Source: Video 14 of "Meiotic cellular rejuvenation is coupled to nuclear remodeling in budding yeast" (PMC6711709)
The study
The authors use time-lapse fluorescence microscopy to follow nuclear components, including nuclear pore proteins and age-associated material, in budding yeast (S. cerevisiae, SK1) cells going through meiosis and gamete formation.

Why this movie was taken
It is a mutant test. The young diploid cell is spo21Δ; SPO21 is needed for spindle pole bodies to start new gamete plasma membranes in meiosis II, and its loss blocks their formation. Nup170-GFP (appears green) marks an inner ring nucleoporin of the nuclear pore complex; Htb1-mCherry (appears magenta) marks histone H2B, so chromatin. Single merged panel; the caption describes one cell, but several are in view and which is meant is not labelled. Live imaging in sporulation medium at 30°C; widefield, deconvolved, normally shown as maximum projections. Methods give one image every 15 min for 15–18 h; playback is 4 frames per second, with each time point repeated in the file. No clock is printed. Scale bar 2 µm.

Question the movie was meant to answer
Where is the Nup170-GFP signal relative to chromatin as a cell lacking SPO21 goes through meiosis?

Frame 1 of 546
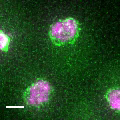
Each of these diploid yeast cells still has one undivided nucleus, so they are before the first meiotic division, probably in prophase I or earlier. Htb1-mCherry fills each nucleus with broad, uneven chromatin, and Nup170-GFP forms a patchy rim around it, as expected for nuclear pore complexes set in an intact envelope. The uppermost nucleus, about 3 µm across, shows this best: chromatin is uneven, and along its lower side the rim stands off from it, perhaps around the histone-poor nucleolus. The nucleus cut off at the left edge is more compact and brighter in both markers, so that cell may be in a different state.

Budding yeast keeps its nuclear envelope through both divisions, so one nucleus must be drawn out into four chromatin-containing lobes. Normally, in meiosis II, spindle pole bodies acquire a Spo21-containing outer plaque that starts a new plasma membrane, which grows around each lobe and decides what the gamete inherits. Without SPO21 those membranes should not form, while the chromosomes can still divide. The test is whether nuclear pores then stay with the chromatin or part from it, which asks whether gamete membranes help sort them. For now, pores and chromatin belong to the same nucleus.

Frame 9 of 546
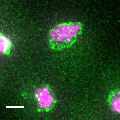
The nuclei are still undivided, but they are changing shape and rearranging their chromatin, probably within one 15-minute imaging step. The uppermost nucleus has gone from rounded and notched to a tapered oval. Its chromatin now lies to one side, leaving a wider histone-poor crescent still bounded by Nup170-GFP. That strengthens the guess that this is the nucleolus, though no nucleolar marker confirms it, and it shows that pores can line envelope with little chromatin beneath it well before any division. In other work, prophase I chromosomes are pulled about through telomeres coupled across the envelope to cytoplasmic actin, which deforms the nucleus; that could explain so quick a change.

The lower nucleus has become narrower, with denser, brighter Htb1-mCherry and a patchier pore rim. Chromatin compaction is possible, but so is rotation to a different view. A faint Nup170-GFP focus beside it could be an envelope extension or unrelated signal; one time point cannot show that pores have detached.

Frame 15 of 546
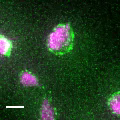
The lower cell has probably gone through its first nuclear division. In place of one compact nucleus there are now two Htb1-mCherry masses, their centres about 4 µm apart, with faint Nup170-GFP puncta strung between their tapered, facing ends. This fits anaphase I, with the spindle elongating inside a closed envelope and a thin envelope bridge still joining the lobes. Each mass is dimmer than the parent nucleus, as expected if the chromatin was shared out. The compact chromatin in the last frame was therefore more likely pre-division condensation than just a rotated view.

Nuclear pores seem to travel with the chromatin here: puncta cap the far side of the upper mass and flank the lower one, with only a few in between and no large pore-rich remnant left behind. The cell was thus not held up in this division by loss of SPO21, which acts in meiosis II.

The uppermost nucleus is still undivided, and its pore-lined, histone-poor crescent has swung round to another side, so these cells are not synchronous.

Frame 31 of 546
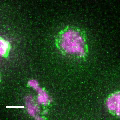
The lower cell is probably entering meiosis II, about two imaging steps (30 minutes) after anaphase I. The upper chromatin mass first rounded up and compacted, then stretched into a small lobe and a larger one joined by a continuous Htb1-mCherry strand, as expected if a second spindle is elongating inside the envelope. The other mass has also become elongated beside it and continues beyond the view, so four lobes cannot be counted. The second division thus seems to proceed without Spo21, as expected if only membrane initiation is lost.

Nup170-GFP still flanks the dividing chromatin, with a cluster at the outer tip of the small lobe and more along the larger one. Other puncta lie in a chromatin-poor patch between the two masses. They could sit on envelope linking the lobes or be pores starting to part from chromatin; later frames must decide.

The uppermost nucleus remains undivided. Its broad histone-poor crescent swung again, then gave way to a narrower gap beneath the pore rim, so its interior is still mobile.

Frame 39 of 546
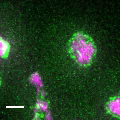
The lower cell appears to be progressing through anaphase II. Within one imaging step, its small upper lobe has moved away from the chromatin below, widening their separation from about 2 to 3 µm, and the thick Htb1-mCherry strand has thinned into faint, possibly paired threads. Two chromatin arms now diverge farther down, but the view cuts them off and I cannot match each to its earlier mass, so four lobes remain unconfirmed.

Nup170-GFP is faint around the upper lobe and stronger in puncta along the threads and over the lower chromatin. Pores are thus unevenly spread, but the puncta probably lie on envelope still joining the lobes, and overlapping lobes in projection could exaggerate their crowding. This is not yet clear separation of pores from chromatin.

The uppermost nucleus remains undivided. It has shifted about 1 µm and become a smooth oval, with its histone-poor zone now toward its upper end. A short Nup170-GFP-rich bar across its chromatin may be an envelope fold.

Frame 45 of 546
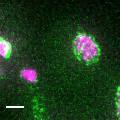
The lower cell appears to have finished pulling its chromatin apart, with nuclear pores on the envelope between the lobes as well as on a lobe itself, probably within one imaging step. The Htb1-mCherry threads are gone, and the upper lobe has moved about 1 µm farther away as a compact, evenly bright mass, as expected at the end of anaphase II. The other chromatin has left the midregion, probably beyond the view, so the total lobe count is still unknown.

A loose Nup170-GFP cluster with almost no chromatin lies about 2 µm from the upper lobe. The strong Htb1-mCherry nearly hides it, but a faint Nup170-GFP outline still surrounds that lobe, roughly 40% as bright as the brighter parts of the cluster. This is a local, partial separation in a spo21Δ cell, not a clearing of pores from the nucleus. The cluster probably sits on envelope left between the departing lobes; whether it is still joined to them, and whether it stays apart, remains open.

The uppermost nucleus is still undivided, with patchier chromatin and its histone-poor zone now toward the lower end.

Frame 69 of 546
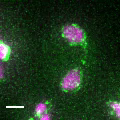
The uppermost cell has now gone through anaphase I, within one imaging step: its undivided nucleus has become two chromatin masses about 5 µm apart. Just before, the nucleus briefly put out a Nup170-GFP-lined extension about 2 µm long, probably envelope pulled by the cytoskeleton. It then took on denser, notched chromatin with pores clustered at one end. Both daughter masses keep a patchy pore rim, and only a thin trail of puncta, probably an envelope bridge, lies between them. Pores are again inherited with chromatin in the first division, as in the lower cell.

In the lower cell, the separation seen after anaphase II did not last. By the next time point the isolated upper lobe had left its position, and chromatin lobes reappeared among the pores; two now sit side by side with Nup170-GFP clusters around them. The lobes probably moved back together, bringing chromatin and pores close again, as might happen without gamete membranes to keep them apart. Lobe identity across this step is uncertain, and overlap in projection could mimic reassociation.

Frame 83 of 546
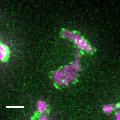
The uppermost cell is moving from meiosis I toward meiosis II, over about two imaging steps (30 minutes). Its daughter lobes first drew closer, from about 5 to 4 µm, and the lower one sent a broad arm toward the upper, as if the long anaphase I spindle had disassembled and the nucleus relaxed. Htb1-mCherry now runs through a neck between them, supporting one still-connected nuclear compartment, though projection overlap is possible. In the last step the upper lobe stretched into a bar about 4.4 µm long, probably drawn out by a meiosis II spindle. The lower remains broad, perhaps seen at another angle. Nup170-GFP lines both lobes, including the bar's tips, so pores have not yet left the chromatin.

In the lower cell, a bright Nup170-GFP cluster lies beside the chromatin lobes, but the lobes are also well covered: their Nup170-GFP is about twice what the isolated lobe carried late in anaphase II. This supports a return of pores to the nuclei, or lobes settling back onto them. The right-edge cell also has a pore-rich focus next to chromatin, but too little of it is in view to judge sorting.

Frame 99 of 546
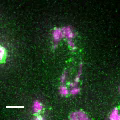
The uppermost cell has gone through anaphase II and, over about two imaging steps (30 minutes), split its chromatin into four lobes, the first complete count here. This shows directly that the second division proceeds without Spo21. One step after the bar-shaped stage, four lobes were already distinct. They now form compact pairs at opposite ends, nearly 6 µm apart, probably pushed there by the two elongating meiosis II spindles. Tapered Htb1-mCherry tails point back toward the middle, suggesting that envelope and trailing chromatin still link the lobes to a shared central region, though I cannot match sister lobes.

Nuclear pores have not been cleared from the dividing nuclei; they stay spread over what looks like the whole stretched envelope. Nup170-GFP puncta run along the tails and through the chromatin-poor middle, but they also still cover both pairs of lobes, where bright Htb1-mCherry partly hides them. Only about 30% of the signal lies clear of the chromatin. In the study's wild-type movie, at the stage when four lobes first separate, Nup170-GFP gathers between them in one dense mass and nearly all of it has left the lobes by the next step. Loss of Spo21 thus probably blocks this gathering, though puncta lying over or under the lobes could be counted as being on them.

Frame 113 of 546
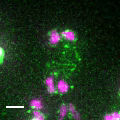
The uppermost cell has probably left anaphase II, with four separate nuclei formed and its nuclear pores divided about evenly between those nuclei and the space between them. Over about two imaging steps, its Htb1-mCherry tails shortened to fragments and then vanished, while the four lobes became compact and bright. In the second step the opposite pairs drew slightly closer, from about 6 to 5.5 µm, as expected once the spindles disassemble.

The Nup170-GFP in the chromatin-free middle persisted and changed from scattered puncta to fainter, diffuse signal with thin, kinked strands. These may be folds of leftover envelope seen edge-on, or Nup170 spreading onto other membranes. Losing the tails weakens my case for an envelope still joined to the lobes, though a thin link could go unseen. Nup170-GFP covers all four nuclei, more clearly in the upper pair; in the lower pair bright Htb1-mCherry hides much of it. The share lying away from chromatin has risen to nearly half, partly because the tails it lay along are gone. No compact pore mass has formed, so separation is broad and partial, far short of the near-complete exclusion in wild type.

Below it, the dim single nucleus cut off by the view now shows two elongated chromatin arms, probably dividing.

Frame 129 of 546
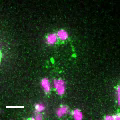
The nuclear pore material lying between the nuclei of the uppermost cell is gathering into compact clusters, probably as leftover envelope collapses or breaks up. Over about two imaging steps (30 minutes), the thin Nup170-GFP strands first gave way to several bright foci, then mainly to two, one about 0.7 µm long, with the haze between them fading. Clumping of Nup170 is another possibility; the merge cannot show whether these are intact pores.

These clusters lack detectable Htb1-mCherry, about an hour after the four lobes separated, but they hold the smaller share. Roughly 60% of the Nup170-GFP is on or beside the nuclei, and this share is rising rather than falling: the upper nuclei have rounded and moved together, with pores gathered beneath and between them, and the lower pair is also studded with pores. A beaded trail runs from one cluster toward an upper nucleus, reviving the idea of a thin envelope link. Without Spo21, most pores are therefore staying with the nuclei. The right nucleus of the lower pair is larger and less evenly bright, perhaps decondensing.

Below, the dim cell's two chromatin arms are now two compact masses, as expected after a division, though which one is unclear.

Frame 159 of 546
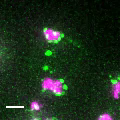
Over about an hour (four imaging steps), part of the Nup170-GFP between the nuclei of the uppermost cell is drawn back to them, leaving only about 30% away from chromatin. First a thick tuft built up beneath the upper nuclei, and the cluster on the beaded trail drew in beside them. Pore-bearing strands then reached toward both nuclear pairs. This supports leftover envelope retracting along thin links, and without Spo21 no gamete membranes should stand in the way. New pore assembly could also contribute.

In the last step the remaining strands and haze gave way to two round, chromatin-free bodies, the larger about 0.8 µm across. Round Nup170-GFP blobs also stud the nuclei in place of fine puncta. Such an abrupt change suggests envelope breaking into vesicles or Nup170 aggregating, perhaps as the cell deteriorates. Vacuole lysis, which normally removes excluded pores, seems less likely, because almost no Nup170-GFP signal is lost. Each pair's chromatin now forms one irregular mass, the upper pair first, through crowding, overlap or fusion. Late pore positions may therefore partly reflect breakdown.

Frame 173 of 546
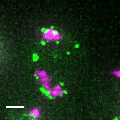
The lower nuclear pair in the uppermost cell is losing its compact form, probably because its envelope no longer holds the chromatin in a rounded shape. Over two imaging steps (30 minutes), its Htb1-mCherry mass first became a dimmer oval, then a bent strip about 3.5 µm long with a narrow neck. Bleaching alone is unlikely, since the upper mass stays bright and compact. Two fused or still-linked nuclei moving apart could also give this shape, so breakdown is not proven.

Nup170-GFP remains in discrete blobs that shift around the chromatin, some now clearly standing off from the upper mass, and no smooth rim has returned. Being close to chromatin therefore need not mean working pores in an envelope, which weakens my reading of pore return. The larger chromatin-free body persists. The smaller one disappeared in the first step, as beaded puncta appeared beside the lower chromatin; it may have joined them or the larger body. Its contents are thus still mobile, with no sign of orderly nuclear rebuilding.

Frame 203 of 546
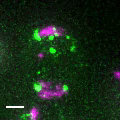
The lower chromatin in the uppermost cell is losing material, so its nucleus is probably no longer a sealed, orderly compartment. Over about an hour (four imaging steps), the bent strip shortened and put out a small Htb1-mCherry knob. The knob rounded up, moved away on a thinning thread, and now lies nearly 3 µm from the mass with no visible link and almost no Nup170-GFP. It could be a chromatin fragment, a tiny nucleus or clumped histone; what pulls it is unmarked. Because the strip shortened instead of splitting, two nuclei moving apart now seems less likely.

The remaining lower mass has spread into a dim, hollow shape about 3 µm wide, and the upper mass has gained a fainter extension, suggesting that it too is loosening. Nup170-GFP is gathering into fewer, larger blobs at the chromatin's ends, and the two chromatin-free bodies seen midway gave way to one main body, probably by fusion or clumping. Late Nup170 positions thus look more like breakdown than sorting.

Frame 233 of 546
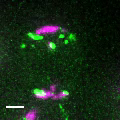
The uppermost cell is still rearranging damaged nuclear material without rebuilding nuclei. Over about an hour (four imaging steps), the stray Htb1-mCherry fragment came back next to the main Nup170-GFP body in the first step, changed sides, and now overlaps it. Staying paired suggests they stick together or share a compartment, though overlap in projection is possible, so this body is no longer clearly chromatin-free.

The lower chromatin's hollow first filled in, then the mass flattened into a strip with a short stub, with Nup170-GFP blobs still at both ends. The upper chromatin also flattened but stays dense and bright, and its faint extension has nearly gone, so I was wrong to read that as steady loosening. Its largest Nup170-GFP blob became a rod about 1.6 µm long beside it. Flattening at opposite ends of the cell could reflect pressure from a swollen vacuole, which is unmarked. Much Nup170 still persists, clumped rather than forming rims.

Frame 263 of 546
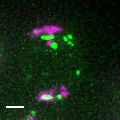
The uppermost cell still shows no nuclear rebuilding, and over about an hour (four imaging steps) its Nup170 persists as mobile clumps. Between the first and second steps, the upper chromatin spread into a patchier, curved cap, and it is now nearly 4 µm long. The Nup170-GFP rod shifted from its end to beneath its middle, while smaller foci lined up along the same curve. That fits material squeezed against the cell edge by something large and unmarked, perhaps a swollen vacuole.

The stray Htb1-mCherry fragment has re-emerged beside the main Nup170-GFP body, still touching it. The two therefore probably stick together rather than mix, and their earlier overlap was at least partly projection.

The lower chromatin broke into uneven lobes and now arches around a gap, with Nup170 clumps on or beside it. A lone punctum in the mid-cell probably came loose from a cluster. In normal gametogenesis, excluded pores are destroyed when the vacuole lyses; here bright foci remain, though GFP can outlast its partner protein.

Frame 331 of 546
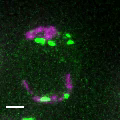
The lower chromatin of the uppermost cell has lost its nuclear shape and spread thinly along a curved boundary. For about an hour its Htb1-mCherry stayed a lobed clump around a gap. In the next hour or so it flattened fairly quickly into a U about 5.5 µm across, with an arm up each side. This supports squeezing around a large round compartment, perhaps a swollen vacuole: in the study's wild-type movie with a marked vacuole, that organelle takes up much of the cell during meiosis. Chromatin lining the cortex of a dying cell could look the same. If an intact vacuole is there, lysis has not happened yet.

The Nup170-GFP clumps did not spread with the chromatin: one remains at the base of the U and another at its bend, so pore protein and chromatin move independently. Above, the chromatin became thicker, mottled and dimmer. The stray fragment shrank from view against it, probably merging or dispersing, while its Nup170 partner stayed separate. The wandering mid-cell punctum also vanished, but most Nup170 signal persists, with no rebuilt rims.

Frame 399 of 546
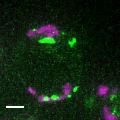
The uppermost cell goes on consolidating its Nup170 without rebuilding nuclei. Over about two hours, the two Nup170-GFP clumps under the upper chromatin joined roughly midway, then flattened within about a step or two into one rod some 1.8 µm long that has since changed little. Two side clumps touched only near the end. Sticky aggregates or fusing membrane remnants could both do this, but joining is not the rule: the clump at the base of the chromatin U stretched and split in two, and the one at its bend also divided, leaving a piece outside the chromatin arm.

The U narrowed from about 5.5 to under 5 µm, its arms shortened and a gap opened near one arm, perhaps as the compartment or the whole cell shrinks. Small puncta roamed the mid-cell for about an hour before vanishing, so the lone punctum's earlier loss need not have been permanent; projection hides their depth.

In the last half hour a neighbour at the right edge suddenly came into view, with bright Htb1-mCherry masses and separate Nup170-GFP foci. Its Htb1-mCherry has already fallen by about a third in one step, so it may be breaking down too; what moved it is not visible.

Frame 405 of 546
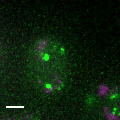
The uppermost cell has abruptly collapsed, within about one imaging step, probably because its large compartment burst or the whole cell lost turgor as its plasma membrane failed. The main Nup170-GFP bodies at its two ends have come from about 6 to 3 µm apart, and the chromatin arcs, no longer stretched, have shrunk to dim fragments holding about a fifth of their former Htb1-mCherry. Bleaching or refocusing cannot explain such a change of shape while neighbours keep their positions. The right-edge cell, however, also lost over half of its Htb1-mCherry in this step, so histone loss is not peculiar to this cell.

Histone has probably been digested or has dispersed. The Nup170 clumps lost about half their signal but the densest survived: the rod rounded into a compact body, and one round body replaced the two at the base of the U. This suggests the rod had been flattened by pressure. A haze now fills the shrunken cell, appearing just as the clumps dim, so it is probably Nup170-GFP released from them, with autofluorescence of a dying cell an alternative.

Vacuole lysis fits better here than at the earlier abrupt change, though no vacuolar marker confirms it. Either way, this is death-like breakdown, not nuclear pore sorting.

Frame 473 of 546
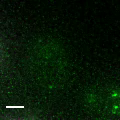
The uppermost cell finishes its breakdown by losing nearly all of its nuclear material, most of it within the first hour of about two. Its last Htb1-mCherry disappears within the first step, while the Nup170-GFP clumps shrink almost in place and are specks within about three. The haze is brightest at the collapse itself and fades over the same hour to a dim level, which favours freed GFP that is then digested or leaks away over lasting autofluorescence as its main source. Only one faint lower speck and a dim, cell-shaped haze remain. The Nup170 clumps I said survived the collapse thus only outlasted histone briefly.

The right-edge cell also loses its remaining Htb1-mCherry early, within about three steps, yet keeps bright Nup170-GFP foci. Refocusing alone is therefore unlikely, and GFP bleaching cannot explain the uppermost cell's loss. Lytic enzymes from a ruptured vacuole are plausible but unmarked. In the wild-type movie, the excluded Nup170 vanishes while the four gamete nuclei keep their histone to the end. Without gamete membranes there is probably no protected compartment, so nuclei and pores would be destroyed together.

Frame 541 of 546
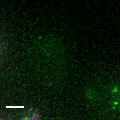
The uppermost cell has stopped changing: over about two hours it remains a dim, cell-shaped haze with one faint lower speck, and neither chromatin nor pore rims return. Its rapid breakdown therefore ended in a stable remnant. The residual signal could be GFP, which resists yeast vacuolar proteases better than most of its fusion partners, or autofluorescence of a dead cell.

At the lower left edge, another cell comes into view with patchy Htb1-mCherry and a Nup170-GFP focus, mainly because the whole field drifts by about 0.4 µm. Histone is thus still detectable, so weaker mCherry detection cannot explain its loss in the uppermost cell. The right-edge cell keeps bright Nup170-GFP foci that change shape slightly, so loss of Nup170 is not synchronous.

The informative stage was anaphase II. Without Spo21, Nup170 stayed spread over the four nuclei and the stretch between them, never more than about half of it lay clear of chromatin before the nuclei lost their form, and part of that was drawn back. Gamete membranes, or Spo21 itself, thus seem to be needed to gather pores into one compartment away from chromatin; the late losses reflect breakdown.

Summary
Budding yeast divides its nucleus inside a persistent envelope, so nuclear pores move with envelope as chromatin is drawn into lobes. The file holds 73 time points, 18 h at 15 minutes each. In the uppermost cell, the undivided nucleus kept a patchy Nup170-GFP rim until anaphase I (2.25 h), when both chromatin masses kept their pores. By 3 h its chromatin had split into four lobes, so the second division proceeds without Spo21. Nup170-GFP then stayed spread over the lobes and the stretch between them, with at most about half of it clear of chromatin. The part in between clustered by 4.25 h, probably as leftover envelope retracted. By 5.25 h about 70% of Nup170 lay on or beside the nuclei, but as round blobs, and each pair's chromatin became one irregular mass. Over the next hours chromatin flattened and Nup170 formed mobile clumps, with no rims rebuilt. The cell collapsed abruptly at about 13.5 h; Htb1-mCherry vanished within a step or so, then nearly all Nup170-GFP within an hour. This is death-like breakdown, perhaps involving vacuole lysis.

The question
Without Spo21, Nup170 is not properly sorted away from chromatin. It surrounds chromatin before division (frame 1) and accompanies it through anaphase I (frames 15 and 69). In anaphase II it covers all four lobes and the region between them: about 30% lies clear of chromatin at frame 99, nearly half at frame 113, and about 30% again by frame 159. In the wild-type movie of the same study, up to about 97% leaves the lobes within two steps and gathers in one dense mass. The lower cell also keeps some Nup170 on its lobe beside a loose cluster (frame 45). So gamete membranes, or Spo21 itself, seem to be needed to gather pores into a separate compartment; another study also found nucleoporin sequestration defective in spo21Δ cells and pores spread around the nuclear periphery [PMC7529410]. The Nup170 in the middle probably sits on stretched envelope between the lobes. Shares are rough, from one cell per genotype in projected, display-scaled images, and no membrane marker confirms that gamete membranes are absent.

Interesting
Nup170 lying between the lobes may be recaptured. A beaded trail and strands led back to the nuclei (frames 129–159), perhaps as connected envelope retracted where no gamete membrane blocks it. Moderately sure; new assembly is an alternative. Photoconverting the Nup170 in the middle, with an envelope membrane marker, would test it.

Nup170 becomes round bodies and rods that join and split (frames 159–399; rods at 263). They could be stacked pores, membrane vesicles or protein aggregates. Sure of the shapes, unsure of the cause. Correlative electron microscopy, co-imaging other nucleoporins and photobleaching recovery would distinguish them.

Chromatin spreads along curved boundaries, then collapses within about one step, and histone disappears before the Nup170 clumps (frames 331–473). A large vacuole that finally bursts, some ten hours after anaphase II, could explain this; plasma membrane failure could too. In wild type the pore mass is lost about seven hours after anaphase II while gamete nuclei keep their histone, so missing gamete membranes may leave nuclei unprotected. Low to moderate confidence. Vacuole membrane and lumen markers, a viability dye and protease-deficient (pep4Δ) cells would test it.

